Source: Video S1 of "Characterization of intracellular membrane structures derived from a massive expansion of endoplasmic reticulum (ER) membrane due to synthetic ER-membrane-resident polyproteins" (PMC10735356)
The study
The authors express synthetic polyproteins targeted to the endoplasmic reticulum (ER) membrane in plant cells and test how the protein's domains affect the ER and the host cell. The designs combine a transmembrane domain (BP22) with domains that can dimerize, such as GFP, YFP or a coiled coil. Most work uses transient expression in tobacco (Nicotiana tabacum) leaf epidermis, usually imaged about 7 days after Agrobacterium infiltration.

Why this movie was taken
It is part of the basic description of living cells expressing these constructs. It is a single-panel confocal time series of 44 frames. Yellow is most likely YFP in the polyprotein, so it shows where that protein is. The file does not say which construct is shown, and tobacco leaf epidermis is inferred from the text. Frame interval and total duration are not stated. A white scale bar is drawn at lower right without a printed length (the paper's confocal figures mostly use 10 µm).

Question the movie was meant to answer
How is the yellow signal distributed in the cell, and what, if anything, changes in its position, shape or brightness over time?

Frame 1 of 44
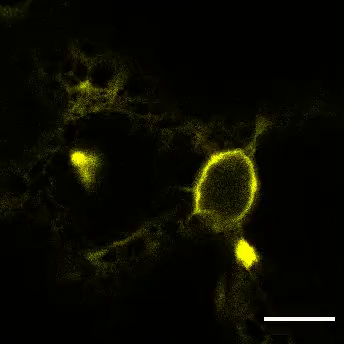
The cell here, most likely a tobacco leaf epidermal cell, carries a synthetic polyprotein anchored in its ER membrane, and the YFP signal shows where that protein has gathered. In such cells the ER is one continuous membrane: it wraps the nucleus as the outer nuclear envelope and runs through cytoplasmic strands to a cortical network, normally remodelled by actin and myosin. Because GFP-type proteins dimerize weakly, more so when crowded on membranes (PMC6471090), proteins on facing membranes can in principle zip them together into stacked or whorled "organized smooth ER". In another plant study, however, such structures also formed with monomeric GFP (PMC8430881). The movie asks where the protein sits and whether those pools move, exchange or reshape.

At the start, the protein is spread very unevenly. It lines a closed, slightly angular oval with a dim interior, probably the nuclear envelope; if the bar is 10 µm, the oval is about 8 by 10 µm, a plausible nucleus. Thin strands leave this rim, as expected where the envelope joins the ER. The surrounding ER is faint and patchy, net-like in places, around dark regions that are probably vacuole. Two compact bodies hold far more protein, probably as clustered ER membrane or aggregate. The one just beside the nucleus is sharp-edged and partly saturated; the distant one has a soft outline and a blurred tail, so it probably lies partly outside the focal plane and its true size is not yet visible.

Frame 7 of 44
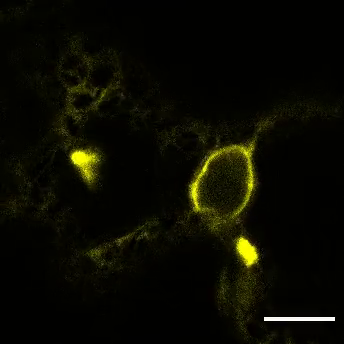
The cell is alive and still remodelling its ordinary ER, while the protein-rich bodies stay put. In the peripheral cytoplasm, a dense, sheet-like patch of ER loosens over these frames into a mesh around rounded dark gaps. The gaps may be network openings or organelles that exclude the protein, and membrane moving through the focal plane could contribute. Actin–myosin activity and streaming probably drive this, so the polyprotein has not frozen the whole network.

The nucleus shifts slightly away from its starting place, by about half a micrometre if the bar is 10 µm, and its envelope becomes gently indented on one flank. Both compact bodies barely move, so whole-field drift does not explain the shift; cytoplasmic forces on the nucleus probably do. The short side strand on the envelope is gone by the third frame, whereas the strand at the opposite upper corner persists and can be followed farther out. Neither body visibly splits or empties, which fits cohesive, slowly changing deposits, although saturation could hide internal exchange.

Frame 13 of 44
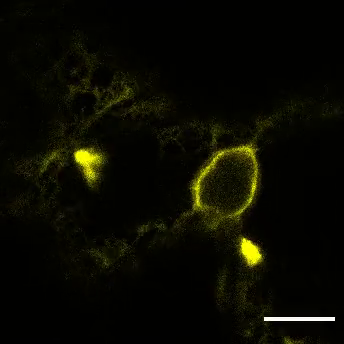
The ordinary ER keeps reorganising quickly while the protein-rich bodies hold together, so the two pools of polyprotein differ in mobility. In the strand running from the nucleus to the far peripheral cytoplasm, a denser patch appears to advance toward the nucleus over frames 10 to 12. The strand thins, and by frame 13 it is broken into faint pieces. This fits ER membrane carried by actomyosin-driven streaming, although the strand may partly have left the focal plane. In the peripheral mesh, the rounded gaps lose their crisp outlines and a straight bundle forms across it, probably ER drawn along actin.

The nucleus and both bodies shift about equally in the same direction, roughly half a micrometre if the bar is 10 µm, so drift of the sample or cell explains this better than separate transport. The envelope's indented flank straightens and its strand-bearing corner sharpens, perhaps under cytoplasmic tension. The distant body's tail brightens modestly, which could mean reshaping or a focus change.

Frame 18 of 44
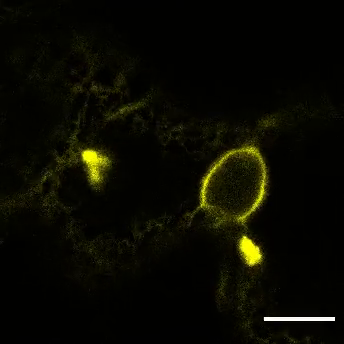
The nucleus and the distant protein-rich body are moving together through a cell whose other deposit stays in place. Both advance in the same direction, by about 1.0 and 0.9 µm respectively if the bar is 10 µm, while the body beside the nucleus moves less than 0.1 µm. Stage drift therefore does not explain it. Cytoplasm linking the nucleus and distant body is probably being pulled or streaming as a unit.

The nuclear envelope becomes smoother and its lower flank tapers into a point aimed at the nearby body, so the gap between them narrows from a little over 3 µm to under 2 µm. This suggests a membrane tether, perhaps under tension; a faint link reaches toward the body, but continuity is uncertain.

The ordinary ER turns over faster: a bundle beside the distant body is thickest at frames 14 to 15, thins to a single line by 16, then loosens into mesh, while the earlier straight bundle disperses and a short new one appears by frame 17. This fits ER sliding along actin. The distant body's saturated part shrinks slightly, possibly because of focus.

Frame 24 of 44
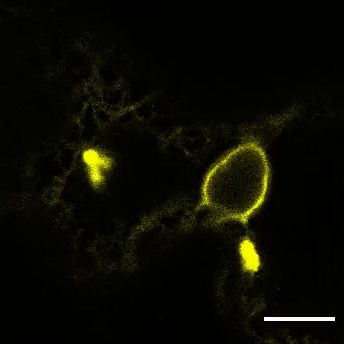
The protein-rich body beside the nucleus lengthens as it turns more upright, so it is cohesive but not rigidly held in view. Most of the turn comes over frames 18 to 20. By frame 23 its long axis has grown about 15%, from roughly 4.3 to 4.9 µm if the bar is 10 µm, with no gain in width. Its near end first reaches toward the nucleus at frame 19 and then backs off, to sit about half a micrometre farther away, while its far end moves out by more. An elongated body tipping into the focal plane would do this; stretching by streaming or by attached ER is also possible. A faint link to the tapered envelope tip remains, which is compatible with a membrane tether without proving continuity.

The nuclear envelope flattens along its flank facing the vacuole, while ER at the upper corner spreads into a cone running outward, perhaps reflecting cytoplasmic tension. The short straight peripheral bundle disperses into mesh by frame 21, and the strand toward the cell's far side broadens from a lacy net into a diffuse band. The distant body looks more forked as its tail brightens, possibly through reshaping or focus.

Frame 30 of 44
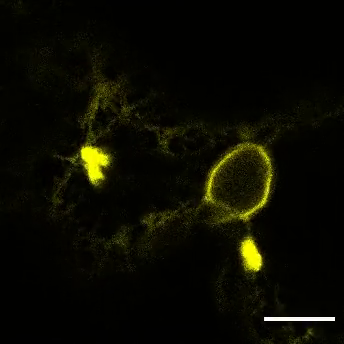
The cell briefly draws its loose ER into a strand along the margin of the vacuolar region and then lets it go, while the protein-rich bodies stay intact. By frames 26 to 28 the peripheral mesh joins scattered ER near the nucleus in a nearly continuous line, following a path where faint ER already lay; it frays into patches by frame 30. A new bundle meanwhile gathers between the upper mesh and the distant body, reaching its tip, with a finer strand at its side. This suggests the body sits within the ER network, probably along actin tracks, but contact alone does not prove continuous membrane.

The distant body seems to grow: its bright outline widens by about 30% and its saturated part nearly triples, filling the side lobes. Its edges sharpen at the same time, while those of the body beside the nucleus do not, so the distant body is more likely rising into the focal plane than receiving protein.

The nuclear envelope rounds up and its outer ER cone thins, consistent with relaxing tension. The nucleus now shifts about half a micrometre away from the distant body (if the bar is 10 µm), so their earlier shared movement does not indicate a rigid link.

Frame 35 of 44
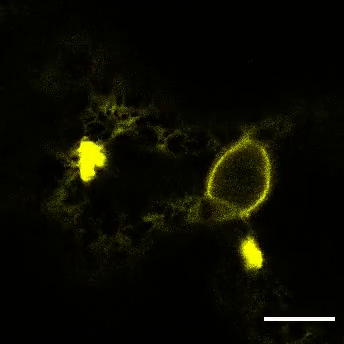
The cell rebuilds its loose ER again within a few frames, while the distant protein-rich body moves as one piece. The bundle touching that body's tip loosens by frame 31. ER then gathers into a diagonal strand from the upper mesh toward the nucleus, clearest at frame 32, which frays into mesh around rounded gaps. By frame 34 a short new bundle slants away from the body's upper end. This switching fits ER sliding along changing actin tracks, and repeated contact strengthens the case that the body is embedded in the network.

The distant body shifts about 0.8 µm (if the bar is 10 µm), partly away from the nucleus, and its long axis turns by nearly 20°. The nucleus shifts about 0.5 µm in a direction the body shares, while the body beside the nucleus moves only about 0.2 µm, so cytoplasmic flow explains this better than stage drift. The distant body's notch partly fills and its bright area grows by about another quarter, with edges at least as crisp; this argues against compaction and fits further entry into focus or a tilt.

The nuclear envelope again draws to a point where the upper ER strand joins, suggesting renewed tension. Near its lower flank, ER broadens around a dark pocket, possibly an organelle.

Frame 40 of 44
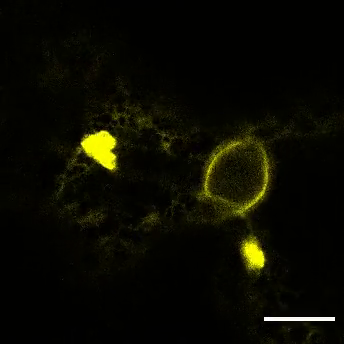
The distant protein-rich body is swung round by the cytoplasm as one cohesive piece, the largest movement of a deposit so far. It first slides about 0.8 µm toward the upper mesh by frame 38 (if the bar is 10 µm), turns some 12° by frame 39, then swings a further 27° and 1.2 µm in the single step to frame 40; over the interval it turns about 45° and shifts about 2 µm. Its lobes and notch turn together with almost no change in area during that step, which favours rotation largely within the focal plane over remodelling. The body beside the nucleus stays nearly still, so the force is local, probably streaming or myosin-driven pulling on attached ER. ER that lay as a curved patch beside the body is now drawn into a thin strand from its outer corner toward the space it left, consistent with a stretched tether.

The short slanted ER bundle disperses by frame 37, and the peripheral ER becomes a finer, fainter mesh; focus or bleaching could contribute to the fading. The nuclear envelope's upper point rounds again, suggesting eased tension, while its lower tip keeps a faint link to the nearby body. The dark pocket below the envelope is no longer distinct, so it was transient or left focus.

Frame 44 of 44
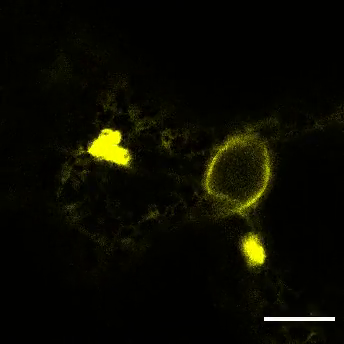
The cytoplasm finishes turning the distant protein-rich body, which slows to a near stop. Over frames 40 to 44 it rotates about 20° and moves a little over 1 µm toward the nucleus (if the bar is 10 µm), but each step is shorter than the last: about 0.7, 0.4, 0.2 and under 0.1 µm. This looks like the tail of the earlier swing, as if a pull were fading or resistance building. Its outer corner stays in contact with faint ER, and as it advances a faint, diffuse strand spans the dark vacuolar region from near its leading tip to the nuclear envelope, clearest at frames 42 to 43 and weaker by 44. That strand could be a transvacuolar path along which it is drawn, though it may simply have come into focus. The notch between its lobes deepens, and a small dim spot persists in the upper lobe from frame 42, so the body may be flexing, tilting or uneven inside.

The stretched strand behind it relaxes into curved mesh by frames 41 to 42, then patches, while ER on the nucleus's far side regains a thin strand. The body beside the nucleus and the nucleus itself shift the same way by about half a micrometre, so their spacing hardly changes; a faint link persists between them.

Throughout the movie, the polyprotein stays in two cohesive deposits, the nuclear envelope and loose ER that reorganises rapidly. Neither deposit visibly splits or merges; saturation leaves exchange between these pools unresolved.

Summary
The cell, probably tobacco leaf epidermis, holds an ER-membrane polyprotein in pools that move very differently. The interval is unstated, so times are frame numbers. Loose ER reorganises within a few frames: sheet-like ER opens into mesh by frame 7, a strand forms along the vacuolar margin at 26–28 and frays by 30, and another forms near 32. Actin and myosin probably drive this, as in other plant cells (PMC7094074).

The likely nuclear envelope stays closed but changes outline, indented at 7, cornered at 13 and 35, and rounder at 30 and 40. The nucleus moves almost 3 µm overall (assuming a 10 µm bar). Two compact, protein-rich bodies persist. The one beside the nucleus turns and lengthens by about 15% over 18–23 and otherwise moves little. The distant one swings abruptly by 40, then slows almost to a stop by 44, turning about 65° since 35. Dimerizing domains may hold membranes together in these bodies, but the movie cannot show molecular contacts.

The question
The movie answers this partly. The polyprotein marks a nuclear-envelope-like rim, faint ER mesh and strands, and two intense bodies, while presumed vacuolar regions stay dark (frame 1). Position and shape clearly change: the mesh is remodelled throughout (1, 13, 24, 35), and the distant body rotates and shifts (35 to 44) without visibly splitting.

Brightness changes are mostly explained by focus. The distant body's bright area grows almost threefold, from about 7 to 19 µm², but its edges become about twice as steep, while the other body's edges soften after about frame 33. The rim ends about a quarter dimmer, yet it recovers near 21–25, and the upper mesh brightens again from 21 to 34, so steady bleaching alone does not fit. Saturation, one optical plane and missing timing leave protein exchange, internal structure and true speeds unresolved.

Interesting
1. The distant body seems to triple in size while the loose ER and envelope end fainter. It could be collecting protein from the network, but it starts blurred and ends crisp, so entry into the focal plane is the better reading; I give accumulation low confidence. Unsaturated z-stacks over time, plus photoactivation of a photoactivatable version of the protein in the ER, would separate the two.

2. The two bodies differ in mobility, and both show faint ER links; a strand also spans the vacuolar region between the distant body and the nucleus at 42–43. They may be held differently, perhaps one through the nuclear envelope and one in streaming cytoplasm. In other plant cells, organized smooth ER bodies connect to the ER network, and small ones migrate along ER strands (PMC8430881). I am confident of the different motion, but not of membrane continuity. FRAP with an independent ER marker and correlative electron tomography could test continuity; latrunculin could test actin dependence.

3. The nuclear envelope draws to points where ER strands join, then rounds up (13, 30, 35, 40). Strands may transmit force to the nucleus; confidence is moderate, since focal changes also alter its outline. Laser-cutting one strand during 3D imaging should make its corner relax, and cells without the polyprotein would show whether this is normal.

